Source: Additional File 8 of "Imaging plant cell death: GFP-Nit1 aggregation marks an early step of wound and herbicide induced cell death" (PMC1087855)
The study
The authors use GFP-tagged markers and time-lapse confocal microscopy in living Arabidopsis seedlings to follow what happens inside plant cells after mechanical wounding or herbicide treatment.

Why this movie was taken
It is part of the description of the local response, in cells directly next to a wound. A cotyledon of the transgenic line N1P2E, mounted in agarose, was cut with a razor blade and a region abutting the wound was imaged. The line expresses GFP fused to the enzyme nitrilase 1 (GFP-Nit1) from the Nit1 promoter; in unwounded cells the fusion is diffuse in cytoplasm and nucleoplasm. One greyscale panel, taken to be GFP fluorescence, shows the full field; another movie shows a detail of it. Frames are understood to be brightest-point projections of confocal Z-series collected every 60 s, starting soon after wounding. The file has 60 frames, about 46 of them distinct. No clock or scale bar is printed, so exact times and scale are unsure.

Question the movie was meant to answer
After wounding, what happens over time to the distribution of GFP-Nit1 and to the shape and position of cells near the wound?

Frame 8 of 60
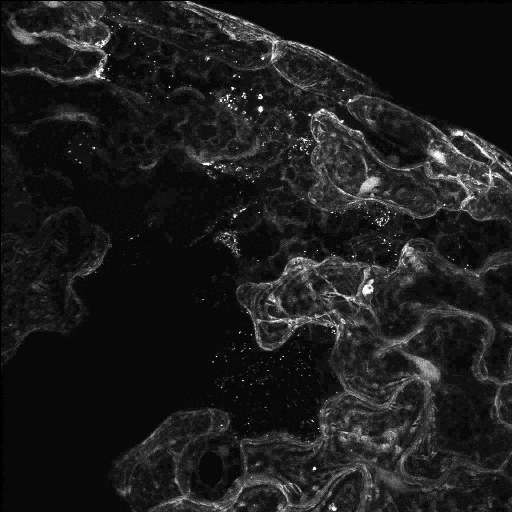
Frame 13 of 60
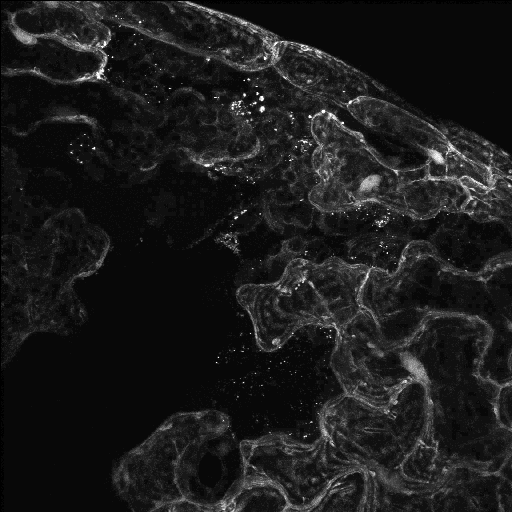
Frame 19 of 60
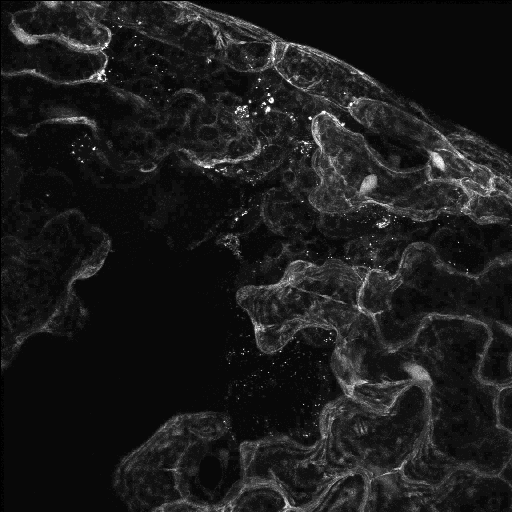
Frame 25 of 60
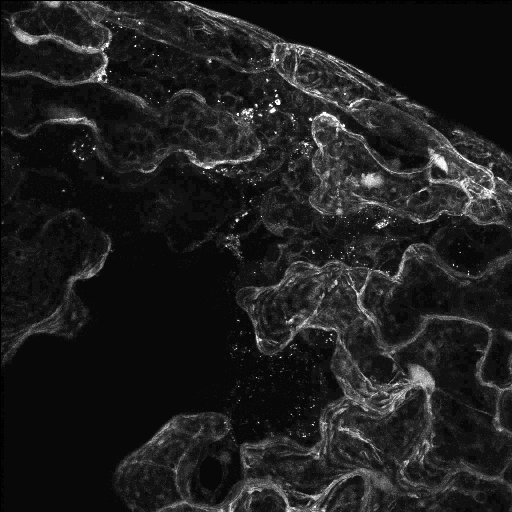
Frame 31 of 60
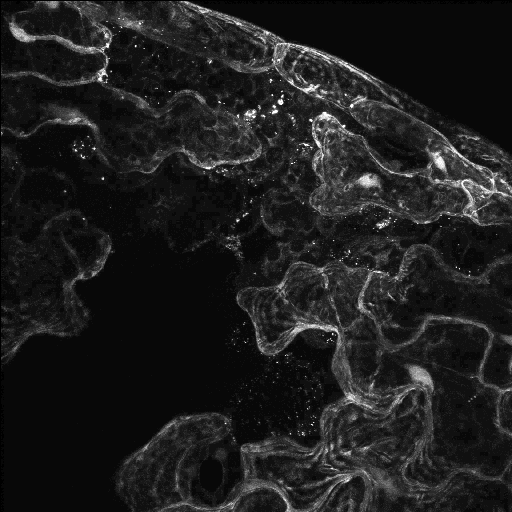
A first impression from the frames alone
A lobed living cell emerges over a damaged region, possibly swelling into space left by dead neighbours. Seen: in the first frames this area shows mainly a faint mesophyll honeycomb. Curved edges appear around frames 10-13. By about 22-24 a continuous lobed outline bounds a cell filled with diffuse GFP-Nit1, and it persists to the end. Its neighbours' outlines do not change this much. Known: turgid cells can bulge when opposing pressure is lost. Inference: an intact cell may be swelling or rising as adjacent protoplasts collapse, which is a shape response that the fixed walls beside the opened cell do not show. Coming into focus would look similar in a brightest-point projection.

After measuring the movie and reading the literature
Lobed cell gets clearer; growth is not shown
One living puzzle-shaped cell beside a cut seems to appear during the movie, but parts of its outline are there from the start and mostly stay put, so what changes is mainly how clearly its edges show.

Height and volume, which the swelling idea most needs, cannot be measured: only flat projections survive. Everything here concerns one cell in one movie.

After a cotyledon is cut, some epidermal cells die and shrink while neighbours live on. The first reader saw a lobed living cell emerge over a damaged area and suggested it swells into space left by the dead.

The change in appearance is real. Contrast rises about 2.3 to 2.7 times in 3 of 3 groups of edges between frames 3 and 23 and then levels off. But the cell does not newly arrive. Lower arcs, right lobe and nucleus are present in averages of the first frames. Of 30 outline points, 20 could be matched from frames 6-10 to the end; 14 moved no more than 2 pixels, 3 moved out and 3 in, median 0.75 pixel outward. A synthetic 5% enlargement gave 14 of 21 outward and a median of 2.75 pixels. So sideways growth near 5% should have shown.

Some results go the other way. The lower edge alone has a median of 1.75 pixels outward, which could be leftover drift or one to two percent widening. Ten points could not be matched, and a simpler tracker was steady at only 9 of 20 positions. Whole-patch fits are weak.

Figure 2A of the paper, shown for a shrinking nucleus, appears to be single sections of this same field: the same round nucleus gaining dots beside the same bright oval one. Both lobed walls are drawn at time 0. The match is by eye. The model in Figure 10 shows no neighbour.

Why the edges sharpen is inferred. Displacement differs across the leaf, an early haze fades, and 4 of 8 other outlines follow the same time course. Against a simple focus change, 6 of 8 outlines change less than this one, the adjoining wall not at all, and contrast rises after most drift has ended. The nucleus and interior also brighten, so real recovery of GFP-Nit1 remains the main rival; testing it needs fixed sections.

None of four other movies repeats it; one is a crop and three show other material, so repetition is hardly tested. In S5 a moving neighbour edge cannot be separated from drift. Known work on cut cotyledons reports edges parting and mesophyll rising as tension is released, an ordinary source of height change. Sideways swelling is not supported; a display effect is the most likely reading.

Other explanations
1. Real gain or redistribution of GFP-Nit1 or cytoplasm in this living cell (about 22%). For: nucleus ROI 43->72, lobe interior 28->41, Fig 2A walls look brighter later, S3 cells regain diffuse GFP. Against: no clear granule stage in this cell. The missing test is intensity in a fixed optical section; cannot be run.
2. Upward swelling or lifting by active turgor (about 8%). For: change is local. Missing test: height. Cannot be run, not excluded. Passive lifting belongs under the best explanation.
3. Sideways swelling into dead neighbours' space (about 5% as the cause). For: lower edge median 1.75 px outward, 3 of 20 points >2 px outward; nearby granules move up to 18 px right. Against: 3 of 20 inward, tip -0.25 px, overall median 0.75 px, well below the 2.75 px of the 5% control; outline visible early. A change of 1-2% remains possible but would not make a cell appear.
4. Compression and the brightness jump at frames 23-25 may exaggerate the faint-to-clear look; most of the lower-wall rise comes earlier.

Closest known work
PMC1087855 (source; passages and Figs 2, 10 opened): same recording; outline already drawn at time 0 in Fig 2A; the clearer outline is not discussed. PMC3985187 (passages opened), nearest other paper: in Arabidopsis cotyledons cut edges move apart and mesophyll moves upward when epidermis is removed, i.e. tension release; same organ, passive movement, not a surviving pavement cell swelling. PMC6506278 (passages opened): in ablated roots inner neighbours divide and daughters fill the wound; other organ, slower. Searches 19, 20, 25, 26, 31, 33 returned no matching report; open papers only. Left as new: nothing established; only the untested possibility of vertical movement or GFP recovery in one cell.

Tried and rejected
Peak tracking jumps between parallel contours; replaced by profile matching with dilation controls, which itself fails at 10 of 30 points and still shows a few probable hops (e.g. -8 px). Affine fits are weak. A contrast control in a check called 'top-left cell' lay on the target's own wall; discarded and redone. The granule-cloud moving-edge control was inconclusive. S5 edge and patch tracking failed for the living cell. My first draft said the edges do not move; narrowed to 14 of 20 matchable points within 2 px.

